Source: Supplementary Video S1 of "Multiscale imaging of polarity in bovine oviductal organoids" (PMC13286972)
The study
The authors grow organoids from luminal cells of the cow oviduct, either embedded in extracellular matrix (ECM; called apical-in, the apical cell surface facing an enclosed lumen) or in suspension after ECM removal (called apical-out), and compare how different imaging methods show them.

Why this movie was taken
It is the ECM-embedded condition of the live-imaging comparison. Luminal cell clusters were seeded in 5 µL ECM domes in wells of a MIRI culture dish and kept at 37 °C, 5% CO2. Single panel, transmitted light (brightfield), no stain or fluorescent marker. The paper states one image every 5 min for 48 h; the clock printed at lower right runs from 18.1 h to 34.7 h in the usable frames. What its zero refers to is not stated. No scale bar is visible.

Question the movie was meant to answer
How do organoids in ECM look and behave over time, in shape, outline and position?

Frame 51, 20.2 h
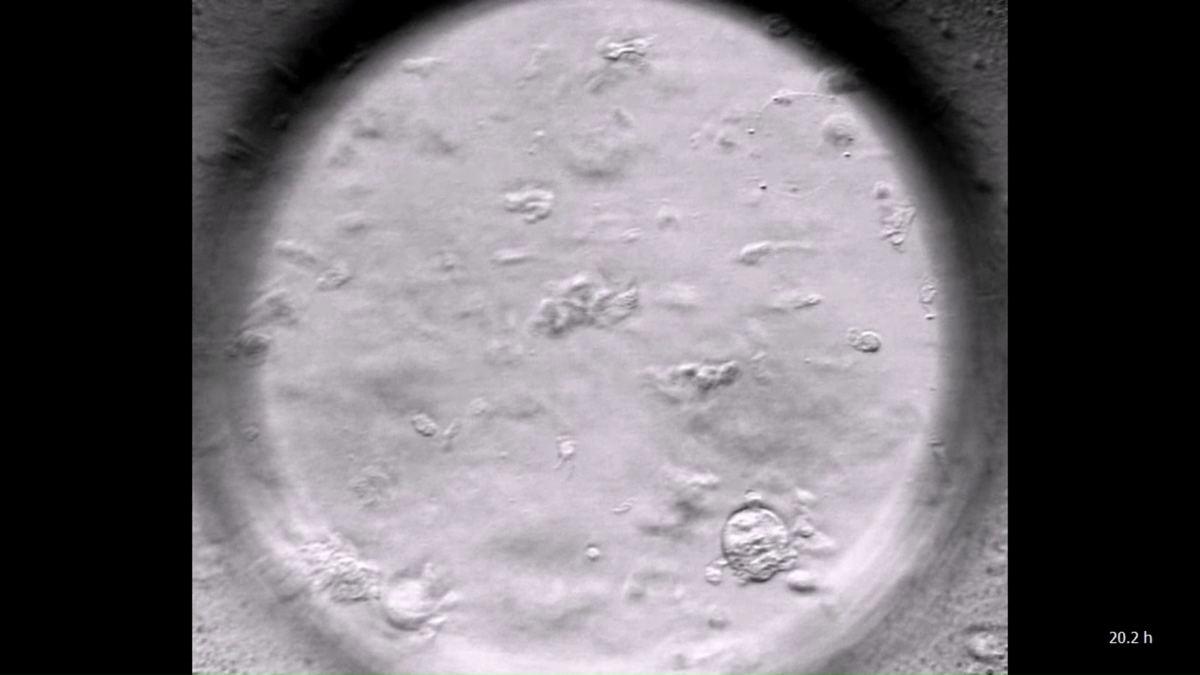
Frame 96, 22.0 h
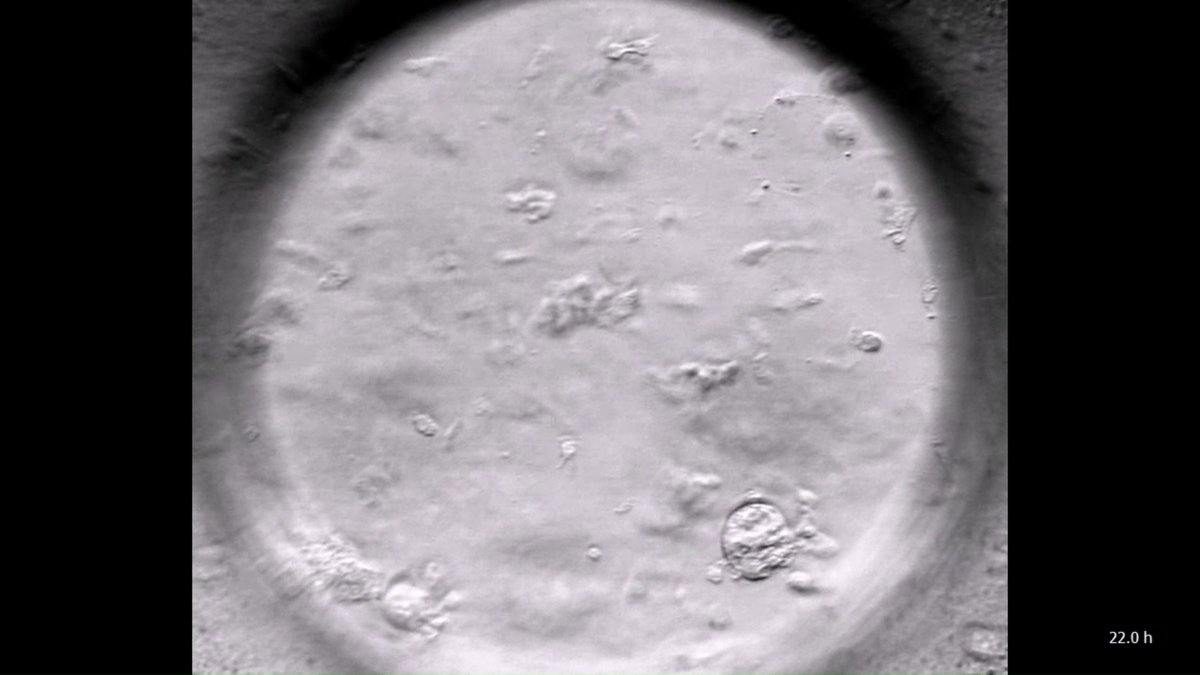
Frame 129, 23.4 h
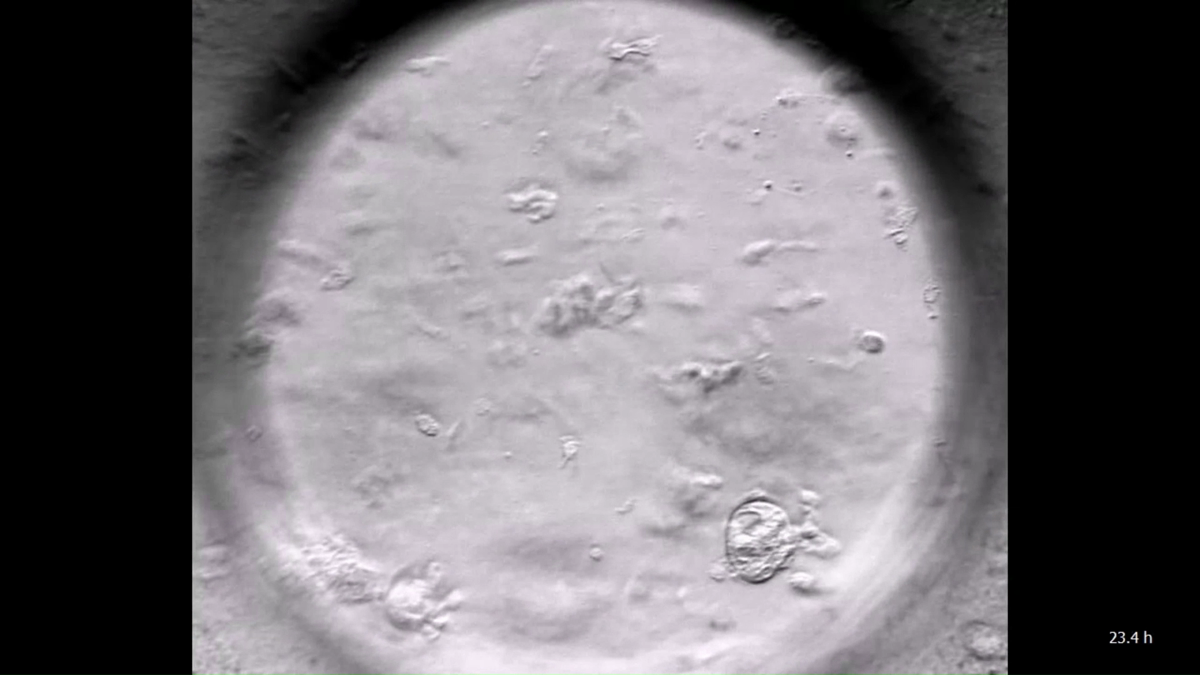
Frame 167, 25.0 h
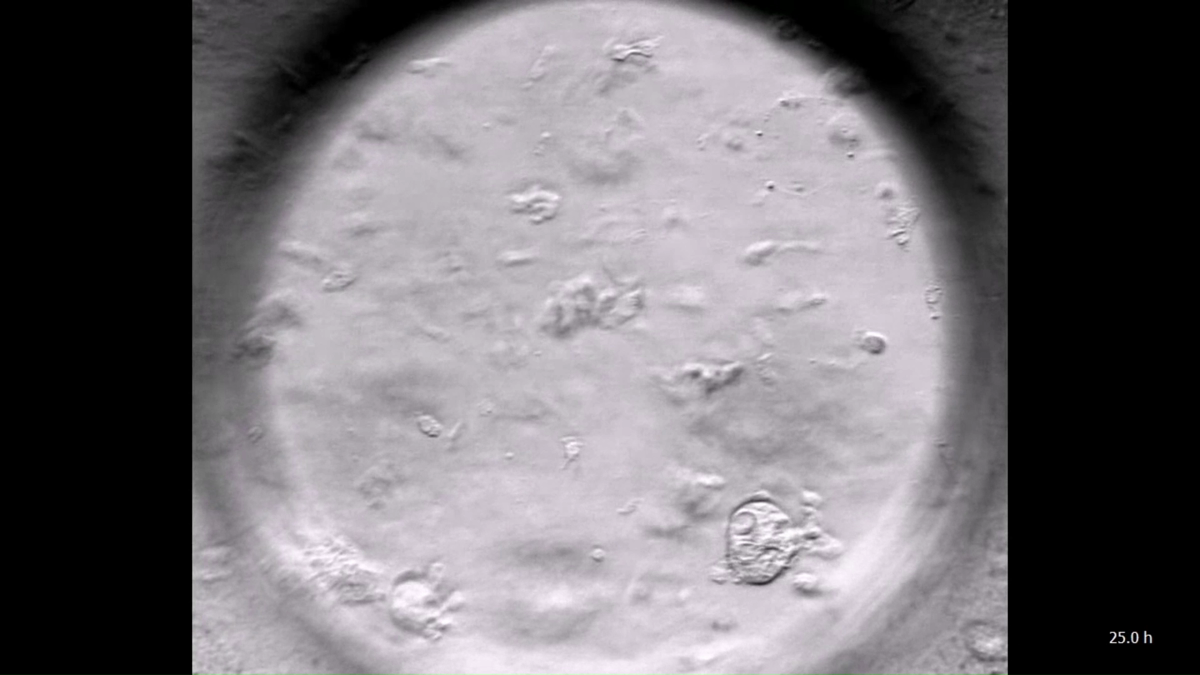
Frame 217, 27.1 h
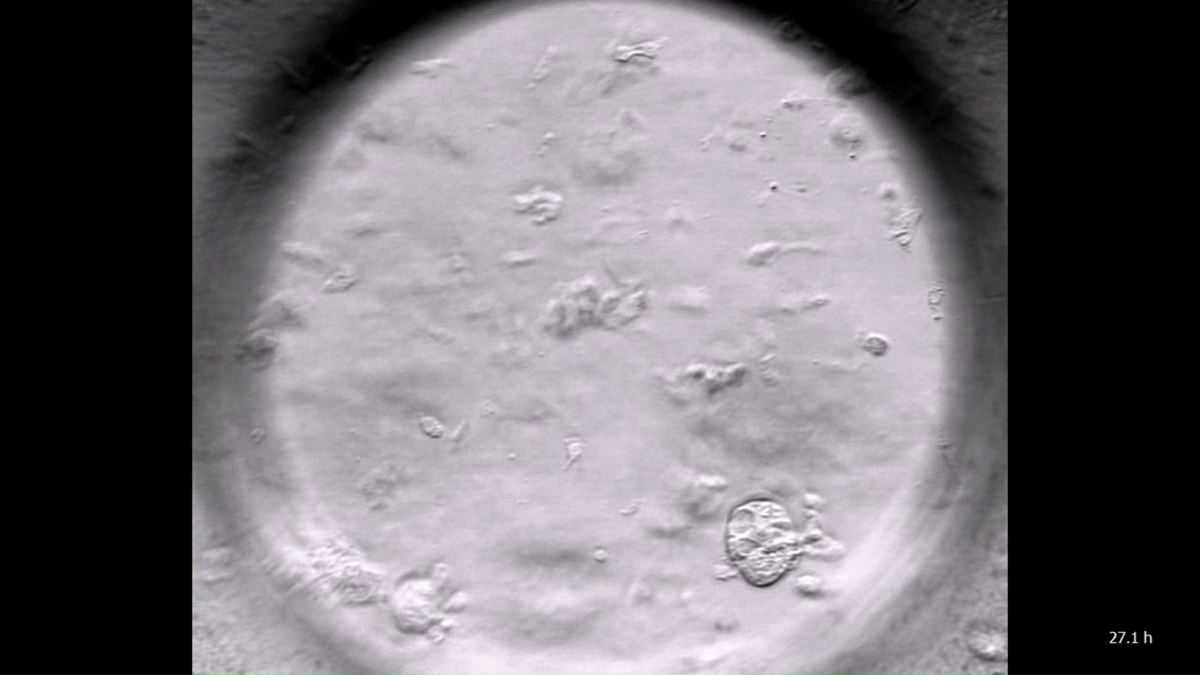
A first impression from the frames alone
Rounded compartments repeatedly appear and fade in different parts of the sphere. Frames: rimmed features appear in turn at upper right, upper left and mid-left, top and right, then mid-left again. Each lasts from about one to a few hours, and none grows into a central lumen. Inference: one possibility is repeated failed lumen opening, with microlumens that leak or close because junctions are not sealed. A second is slow or intermittent rotation carrying one or two persistent cavities through the focal plane. These imply opposite biology: unstable lumens, or stable lumens in a moving epithelium. Rounded cells and folds remain possible.

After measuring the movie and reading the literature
Round outlines come and go inside sphere
Inside one small sphere of cow oviduct cells, round outlines show up and fade over a few hours, but so does every other patch of the sphere, so they need not be cavities that open and fail; they may simply be cells moving through focus, which this movie cannot prove.

A small, compact sphere of cow oviduct cells sits near the lower edge of the ECM movie. The first reader saw round compartments come and go and offered two readings: lumens that open and fail, or lasting cavities in a turning sphere. Neither can be proved here, because nothing is labelled and only one plane was imaged.

By eye, eight round outlines at about six places appear in the 200 distinct images, and none becomes a central lumen. Scored against random circles in the same sphere, only three of eight are clearer rings than chance (A, B, E). The other five are not, although the score is unfair to rings shaded on one side. The observation therefore holds in part.

The outlines are not unusually short-lived. Seven of eight keep their appearance for times within the range of random patches of the sphere, whose median is 3.2 h; the eighth is marginally shorter. Ten objects outside the sphere, each tested from five start times, all last longer than 95% of the in-sphere patches (50 of 50). So the sphere's interior really changes, while its surroundings hold still, and the fading of an outline needs no mechanism of its own.

Turning is weakly supported at most. Optical flow finds almost no net in-plane rotation and recovers synthetic turns. A second estimate allows about 1.3 degrees an hour, and the interior moves partly together in each step, mostly back and forth. Turning out of the plane cannot be tested.

My preferred reading, at about 55%, is that the outlines are cells or nuclei passing through focus. Discs A and B look like lining cells seen face-on in the suspension movie, and the paper's confocal figure shows a rounded cell inside a round compartment. The resemblance is by eye; an automated size comparison failed. Fluid pockets remain possible: two discs, C and F, are shaded as fluid would be, beyond the 95th percentile of random circles. Those same two fail the ring test, and a nucleus could shade alike. Leaky junctions are untested.

The paper reports stable shape and minimal movement for this movie, without tracking. Transient microlumens that grow then deflate are already described in pancreatic cancer organoids. What is left is modest: in one sphere, an outwardly quiet ball has an interior whose appearance turns over in about three hours. Live 3D imaging with membrane, nuclear and fluid labels would decide what the outlines are.

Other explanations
1) Transient fluid microlumens or vacuoles, about 25%. For: shading of C f197 (+67) and F (+52, +47) exceeds the 95th percentile of random circles (+45); Video2 lumens shrink and refill; known elsewhere. Against: C and F, the only candidates by shading, are not rings beyond chance (27th, 35th percentile); B's +31/+36 is inside the null (13% exceed +30); A and I have none; a nucleus could give the same sign; no growth phase seen by eye; persistence ordinary. Leak or junction state untested.
2) Slow rotation carrying stable cavities through focus, about 8%. For: a 1.3 deg/h estimate, partly collective flow and 7 px net upward drift, A and I/B could be one structure moved left. Against: flow-based net rotation -1.8 deg with sign changes; B moves about 5 px in over 4 h. Out-of-plane turning remains possible.
3) Focus drift alone, about 5%. For: slow sharpness trends, one plane. Against: 50 of 50 outside tests persist, though these lie at different depths and are less thick.
4) Chance texture read as rings, likely for some of the five discs that fail the ring score (about 7% for all). Against: A, B, E pass, without correction for eight hand-picked tries.

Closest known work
Nearest: PMC11269295 (opened by passages): brightfield time-lapse of pancreatic cancer organoids in which fluid along a fault line creates transient microlumens that grow then deflate. Same: compartments that appear and fade in brightfield. Differs: dextran work and a feeding lumen support fluid there; here fluid is unproven. PMC12238380 (opened by passages): lumens nucleate and fuse toward one in MDCK, pancreatic spheres and epiblasts; no such resolution here. PMC10266943 (opened by passages): bovine oviduct organoids with a clear lumen at 21 days; no time-lapse passage returned. PMC13190940 (opened, no matching passage). PMC10656516 (abstract only): hydraulic microlumens in adhered vesicles. Left as new: only a measured interior turnover of about 3 h in one bovine oviduct sphere described as showing minimal change.

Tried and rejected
Whole-field registration caused false steps near 23.7 and 27 h in kymographs; replaced by local registration. First crop missed the sphere. Track length discarded because trackers never stopped; resemblance to seed used instead. Shading as a fluid test: wide null (SD 34), only suggestive. Radii in a check were set by hand; an earlier version of this report called them fitted. Automated radii for Video2 cells were inconsistent, so no measured size match is claimed. MIRI well diameter not found, so no micrometres. The nuclear refractive index search settled nothing. Searches on rotating acini and lumen cycles gave nothing closer.

